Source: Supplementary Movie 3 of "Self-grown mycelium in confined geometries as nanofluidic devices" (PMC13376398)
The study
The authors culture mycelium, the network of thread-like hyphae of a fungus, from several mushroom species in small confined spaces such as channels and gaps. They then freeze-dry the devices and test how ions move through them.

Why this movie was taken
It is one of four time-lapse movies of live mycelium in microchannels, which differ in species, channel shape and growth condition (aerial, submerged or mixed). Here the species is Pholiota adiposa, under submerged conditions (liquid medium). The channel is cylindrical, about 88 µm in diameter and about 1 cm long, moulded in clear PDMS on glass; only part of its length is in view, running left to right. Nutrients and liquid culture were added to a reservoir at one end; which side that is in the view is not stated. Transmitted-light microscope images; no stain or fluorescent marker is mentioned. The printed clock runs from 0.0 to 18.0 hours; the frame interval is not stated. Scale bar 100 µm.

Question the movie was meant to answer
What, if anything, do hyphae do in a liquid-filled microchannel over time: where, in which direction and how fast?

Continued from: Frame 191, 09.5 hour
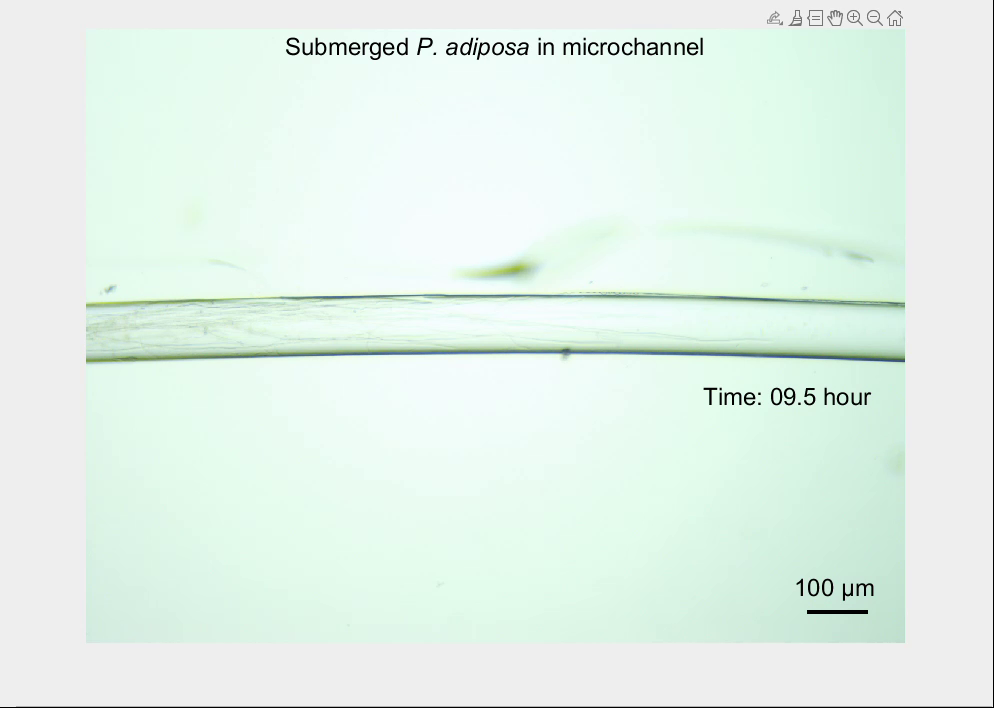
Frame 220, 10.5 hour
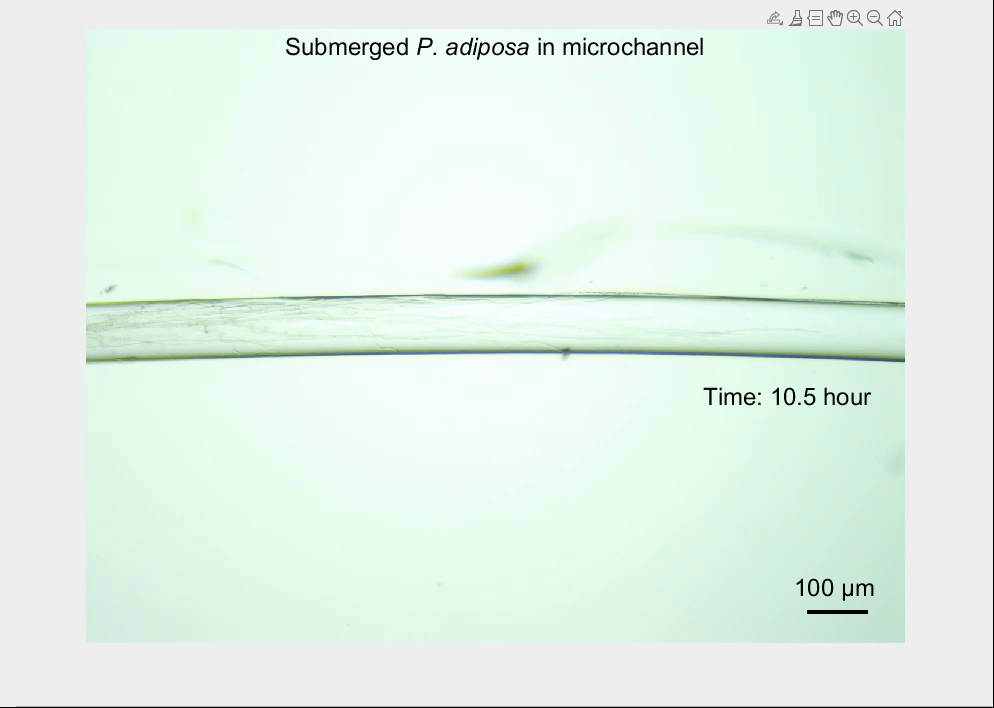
The leading hypha keeps extending at an undiminished pace, and now does so farther from the wall. Its end moves from about 1,140 to roughly 1,220 µm into view, in two steps of about 40 µm, so it still averages about 80 µm per hour. In the first half hour, its already-formed length shifts another 10 µm or so into the lumen, then largely holds its new course. This strengthens the reading of passive bending or rolling of a loosely held filament, and shows again that the apex needs no visible wall contact to elongate.

A second fine filament now runs beside the leader to roughly 1,090 µm. Its position fits the follower that ended near 940 µm at 8.5 h and grew at the same pace. Farther back, side branches lengthen more slowly along the wall the leader has left: the one near 690 µm now reaches about 785 µm, and another, which leaves its parent near 480 µm, extends to about 520 µm. The colony is thus sending fast tips along the tube while slower branches fill in behind, and the lumen beyond the leader still looks empty.

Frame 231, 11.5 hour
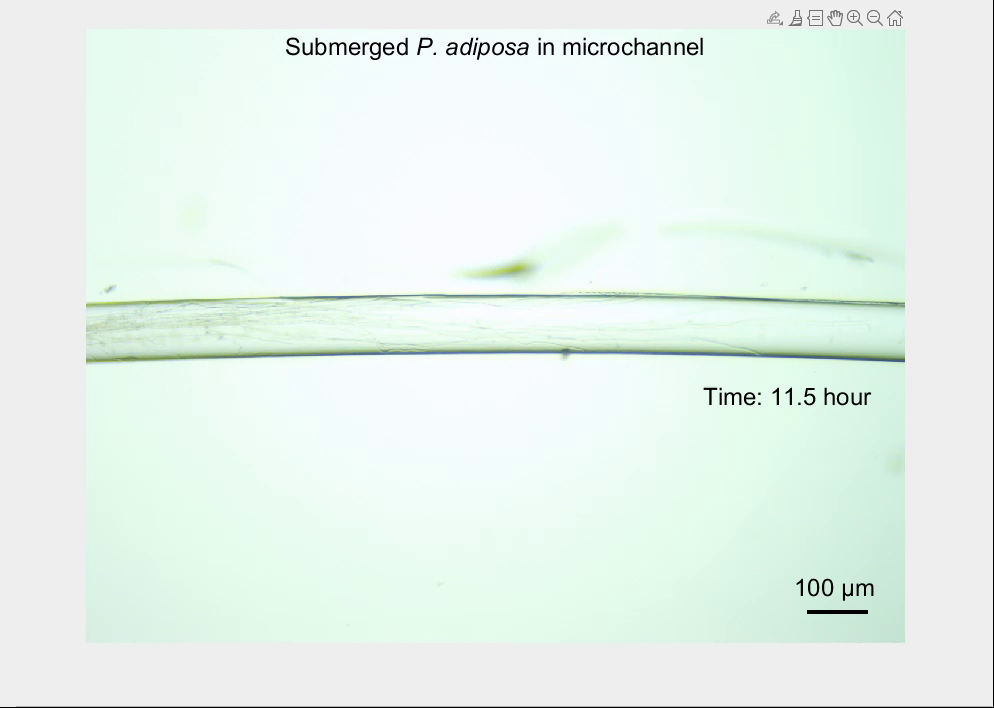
The colony now has tips spreading across the tube's width as well as along it. The leading hypha stays in the lumen, its end moving from about 1,220 to roughly 1,300 µm in two similar steps, while its older length drifts on toward the wall opposite the one it once followed. Elongation thus holds near 80 µm per hour, with no sign that supply to the apex is failing.

A further fine hypha appears at 11.0 h slanting toward the wall the leader has left, ending near 1,075 µm, and meets that wall in projection at about 1,115 µm half an hour later, close to 75 µm per hour. Another slants the other way and lengthens from about 1,010 to 1,045 µm. With different tips heading for opposite walls, a shared cue toward one side looks unlikely; small differences in heading within a confined tube would be enough. Farther back, the side branches near 480 and 690 µm keep lengthening along the wall at roughly half the leader's rate. The network behind thickens slightly.

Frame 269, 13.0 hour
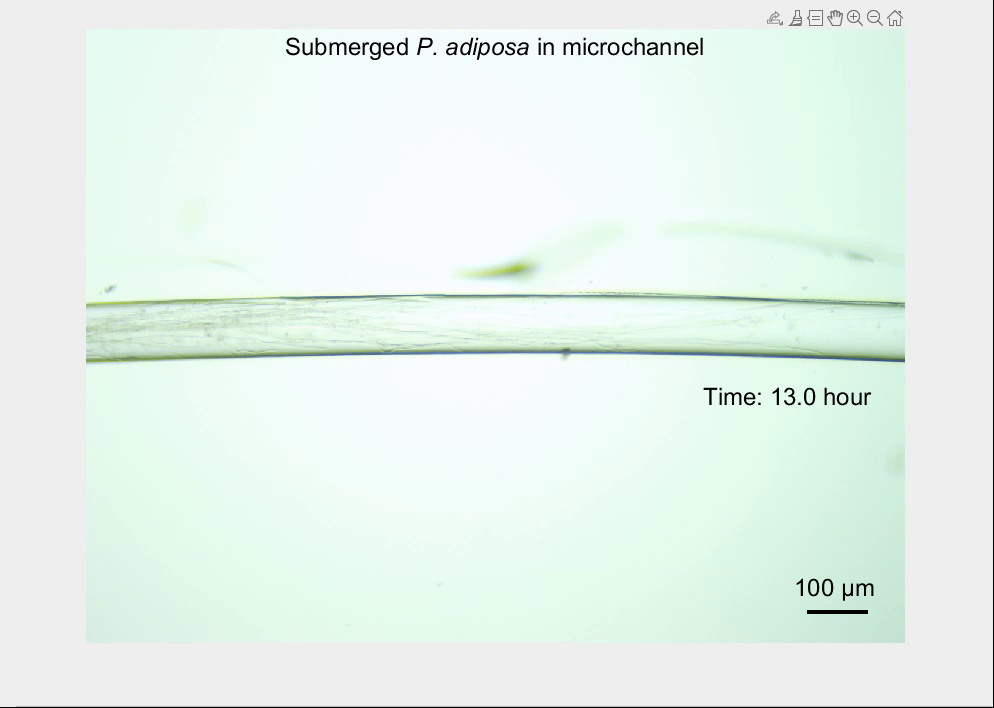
The colony now spans essentially the whole visible stretch, so its leading growth can no longer be timed here. The leader's end stood at about 1,330 µm at 12.0 h, and half an hour later its filament runs out of the field at about 1,350 µm, so it left at its usual 80 µm per hour.

Other tips follow it. The hypha that met the wall near 1,115 µm advances in even steps to about 1,220 µm, close to 70 µm per hour, as expected of tip growth along that wall. Its older length meanwhile lifts off the wall, as the leader's did, so growth and sideways bending or rolling go on together. Two hyphae slanting toward the opposite wall reach about 1,160 and 1,255 µm at a similar pace. A short branch also appears beside a lengthwise hypha near 1,075 µm.

Over the first 600 to 700 µm the network thickens gradually, with more overlapping filaments, probably from branching and later arrivals. This implies that the older mycelium can still support new growth while supplying distant tips. I see no clear growth back toward the entry end.

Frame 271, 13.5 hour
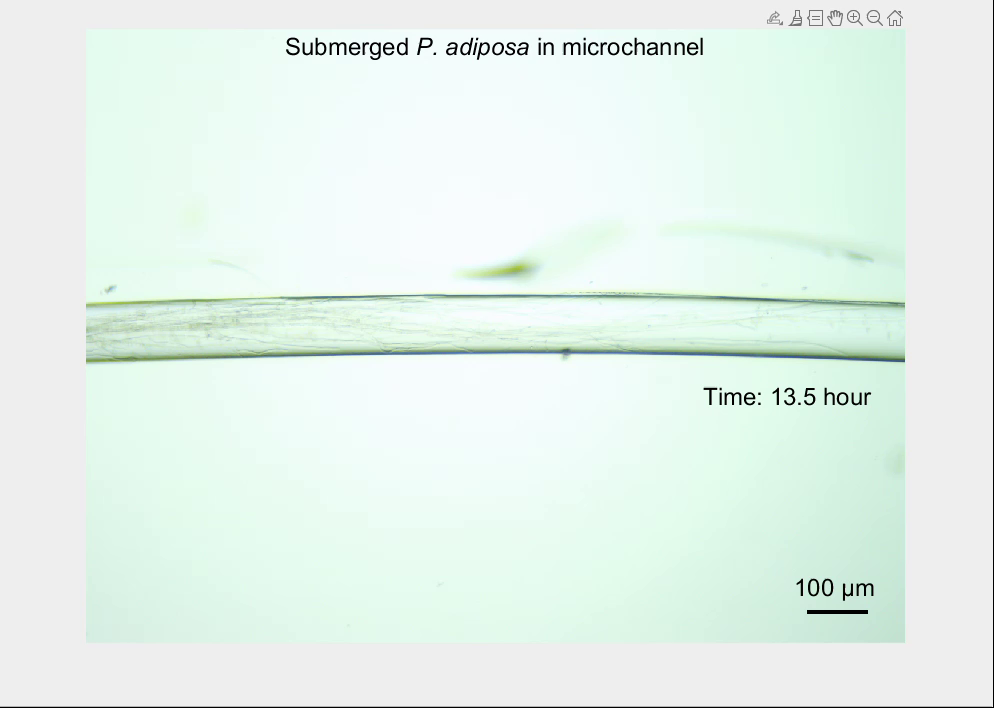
The colony is filling in behind its departed leader while the next tips still advance along the distal stretch. Over this half hour the wall-following hypha gains about 40 µm, from 1,220 to 1,260 µm, and the two slanting toward the opposite wall gain as much, to about 1,195 and 1,295 µm. These followers therefore grow at 70 to 75 µm per hour, almost as fast as the leader did. The short branch near 1,075 µm lengthens by about 20 µm and visibly joins its parent at a shallow fork.

The network also thickens slightly, most clearly in the first 250 to 300 µm, where the filaments between the middle of the lumen and one wall look denser and more overlapping. Some short, crosswise marks among the lengthwise hyphae could be young side branches, but I cannot trace them to a parent, and later hyphae arriving from the entry end would also add density.

The kinked hyphae along the opposite wall, about 270 and 490 µm in, keep their shapes and places, unlike the looser distal filaments. Mutual crossing and wall contact may hold this older part more firmly.

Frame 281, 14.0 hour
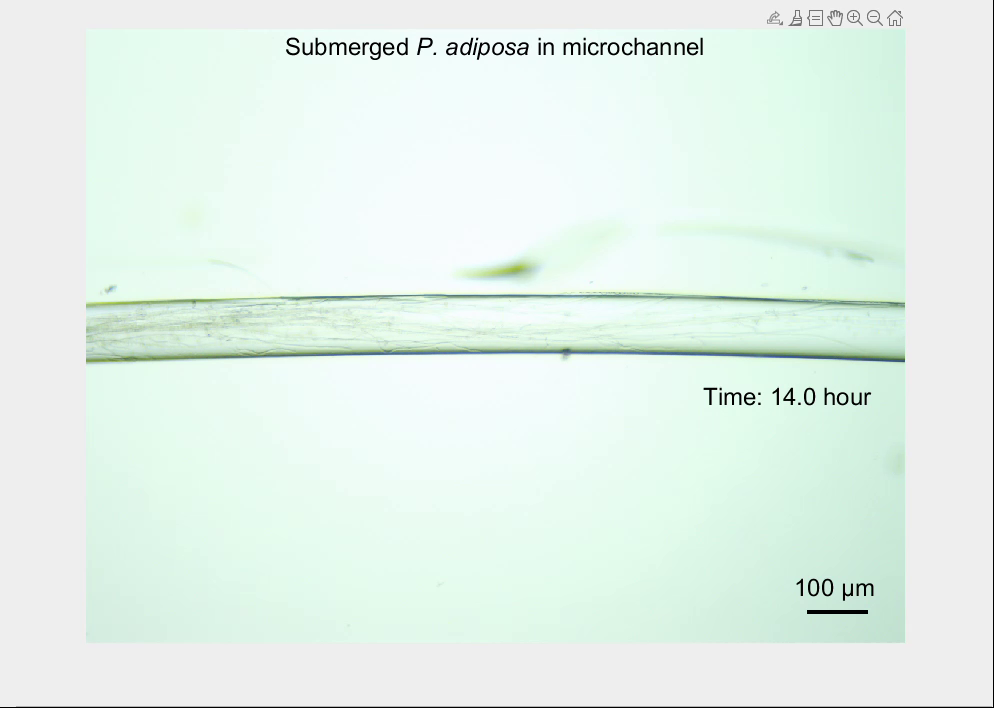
The mycelium keeps consolidating near the entry end while its follower tips go on advancing far ahead. The wall-following hypha reaches about 1,290 µm, and the two on the opposite side about 1,230 and 1,330 µm, each some 35 µm farther than half an hour ago. Their pace, around 70 µm per hour, shows that supply to distant tips persists after the leader has gone. The wall-following hypha's older length lifts about 10 µm or more into the lumen, again probably by passive bending or rolling.

Nearer the entry, growth is slower but still measurable: two hyphae along one wall move their ends from about 335 to 350 µm and from 420 to 440 µm, roughly 25 to 40 µm per hour. The lengthwise hyphae between mid-lumen and the opposite wall overlap marginally more. The kinked hyphae hold both shape and position, which fits crossings and wall contact bracing this older part.

The short crosswise marks persist in the same region without clearly lengthening; they could be very slow branches, debris or hyphae seen partly end-on.

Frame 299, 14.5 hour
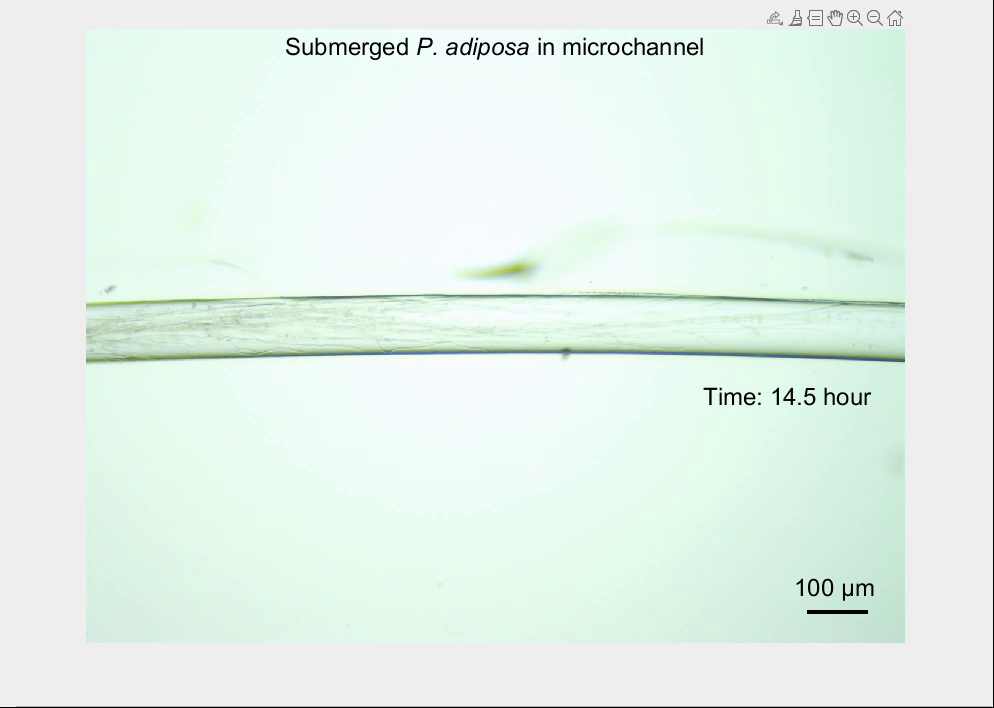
The mycelium keeps filling in steadily behind its departed leader, and growth goes on at several scales. At the far end one follower has passed out of view; the wall-side hypha reaches roughly 1,325 µm and the remaining one on the opposite side about 1,265 µm, both still near 65 to 70 µm per hour. A branch near 1,000 µm, which slants toward the wall, lengthens from about 1,020 to 1,045 µm, while the forked one near 1,075 µm has hardly changed for an hour and may be pausing.

Nearer the entry end, hyphae along one wall gain about 15 µm each, to roughly 360 and 455 µm. The background between the lengthwise hyphae looks slightly more crowded there, although the contrast of the channel edges also shifts. Branching and later hyphae from the entry end remain the probable sources.

The kinked hyphae hold their shapes and positions, as expected of stiffened walls braced by contact and crossings. The short crosswise marks near the entry still do not clearly lengthen, which makes actively growing side branches a weaker explanation for them. This stretch now carries supply to tips beyond the view, probably, though I cannot see that transport.

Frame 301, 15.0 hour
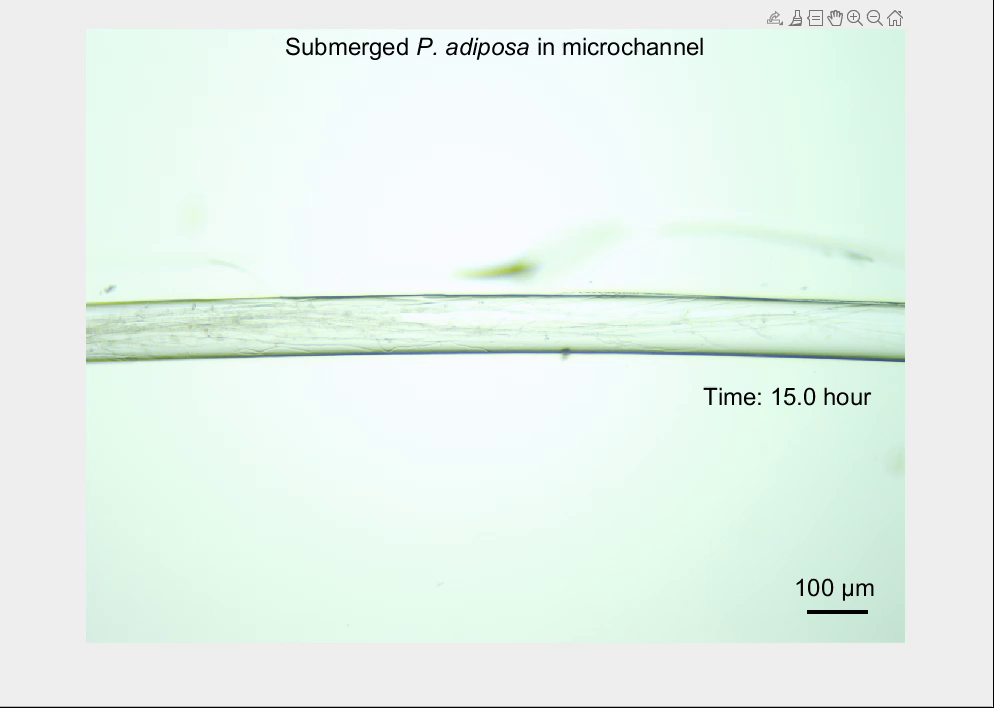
The distal mycelium is filling in by branching, so the stretch the leader crossed hours ago is no longer served only by lengthwise hyphae. The forked branch near 1,075 µm, which had stalled, extends again, its end moving from about 1,115 to 1,135 µm, and the one near 1,000 µm lengthens from about 1,045 to 1,060 µm. Both slant toward one wall. In filamentous fungi branches generally form when a new growth site is set up behind the tip; these two were already present before this interval, and at 30 to 45 µm per hour they grow more slowly than the leading hyphae. Several neighbouring filaments sharpen at once, so a small focus change also makes them stand out more.

The follower near the opposite wall still advances, from about 1,265 to 1,295 µm, which explains why it now meets that wall farther along. The hypha that had followed the other wall has meanwhile moved out toward mid-lumen, again suggesting sideways bending or rolling of older length. The network nearer the entry changes little in layout but goes on darkening slightly.

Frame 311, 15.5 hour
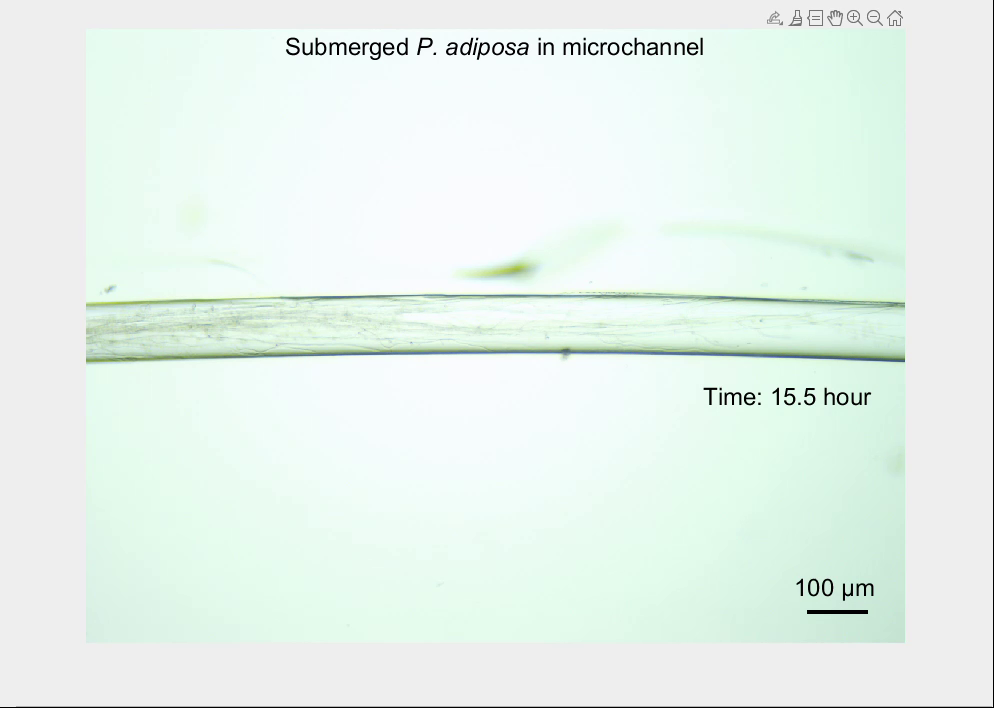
The established mycelium keeps filling in through slow branches, with no burst of new growth in this stretch. The branch near 1,000 µm gains about 20 µm, to roughly 1,080 µm, and the forked one near 1,075 µm gains 25 to 30 µm, to about 1,165 µm. A wavy hypha along the same wall also moves its end from about 1,010 to 1,035 µm. These tips grow at roughly 40 to 55 µm per hour, clearly slower than the leaders, perhaps because a branch starts with a smaller share of the vesicles and cytoplasm coming from behind. The last follower I can time, near the opposite wall, reaches about 1,335 µm, almost out of view.

Oblique hyphae near 1,000 and 1,250 µm change their approach to the wall slightly, which fits continued bending of loosely held filaments. Nearer the entry, around 400 to 600 µm, fine hyphae seem to cross more of the lumen, although a focus shift could reveal existing ones. The kinked hypha near 270 µm stays put, but the one near 490 to 500 µm lifts a little from the wall, so even this older part is not rigidly held.

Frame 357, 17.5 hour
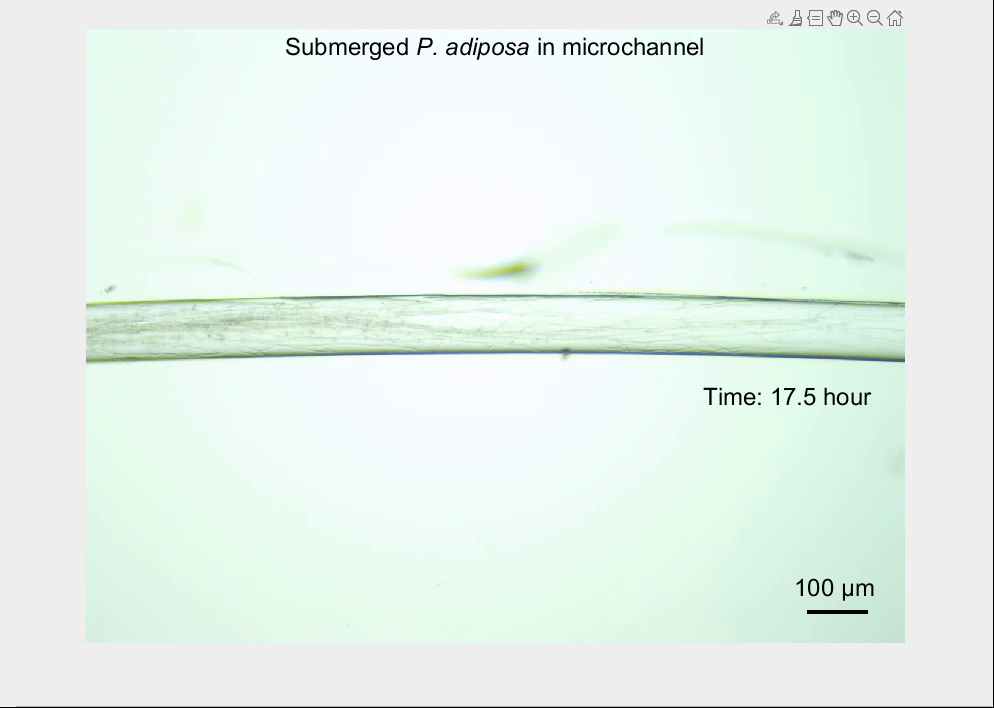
The colony is now thickening its established network faster than in the previous two hours, most visibly in the first 400 to 450 µm. The lengthwise hyphae around mid-lumen gradually merge into a denser, overlapping band, while the surrounding field stays equally bright, and the lumen dims at least as much between 150 and 600 µm. This makes added biomass likely. Later hyphae growing alongside older ones, plus branching, would produce such a band; adhesion between neighbours is possible, but I cannot see it. The band is uneven, with a paler, more open lumen just beyond it.

Along one wall, hyphae extend slowly beneath the older ones, their ends passing from about 380 to 410 µm and from 490 to 540 µm by 17.0 h. Parts of the kinked hyphae there look fainter, perhaps displaced or behind new growth. Farther along, the branch that arose near 1,000 µm turns along the wall and lengthens from about 1,080 to 1,165 µm by 17.0 h, near 55 µm per hour, and a wavy neighbour gains some 50 µm. The colony thus leaves a density gradient: thickest near the probable entry end and sparser where the leader passed.

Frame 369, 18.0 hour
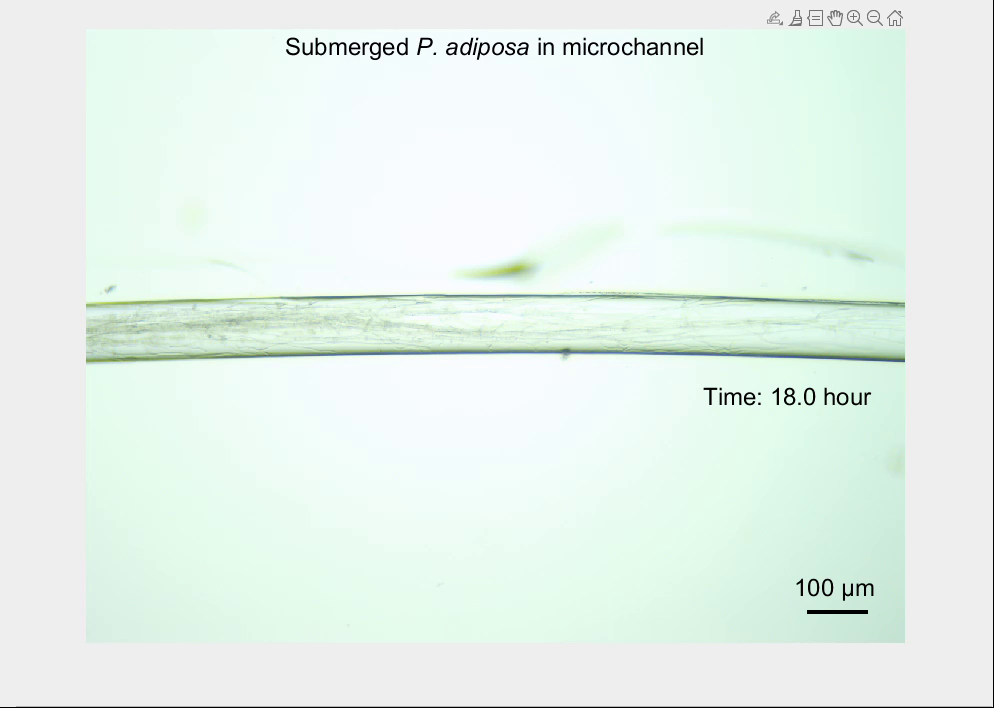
The mycelium ends the movie as a settled framework that is still filling in and shifting. The thick band of lengthwise hyphae nearest the probable entry end holds its layout, yet the lumen darkens slightly again along most of the view, at much the same slow pace as before. Just beyond the band, at roughly 500 to 650 µm, the pale lumen looks more crossed by fine filaments; slow filling-in could explain this, but a change in contrast may also have made some hyphae visible.

Near 1,230 µm, a filament that slanted into one wall now lies flatter along the tube, and its visible end has moved from about 1,240 to 1,265 µm. Growth at its tip can account for the extra length, but its older walled part cannot have grown into that new course, so a loosely held hypha probably bent or rolled as well. Wavy hyphae along the opposite wall, around 850 to 1,070 µm, stand out more without clearly lengthening.

Overall, the movie supports net colonisation away from the entry end, with the leading hyphae advancing at about 70 to 80 µm per hour, branches growing at roughly half that rate, and a denser network developing behind.

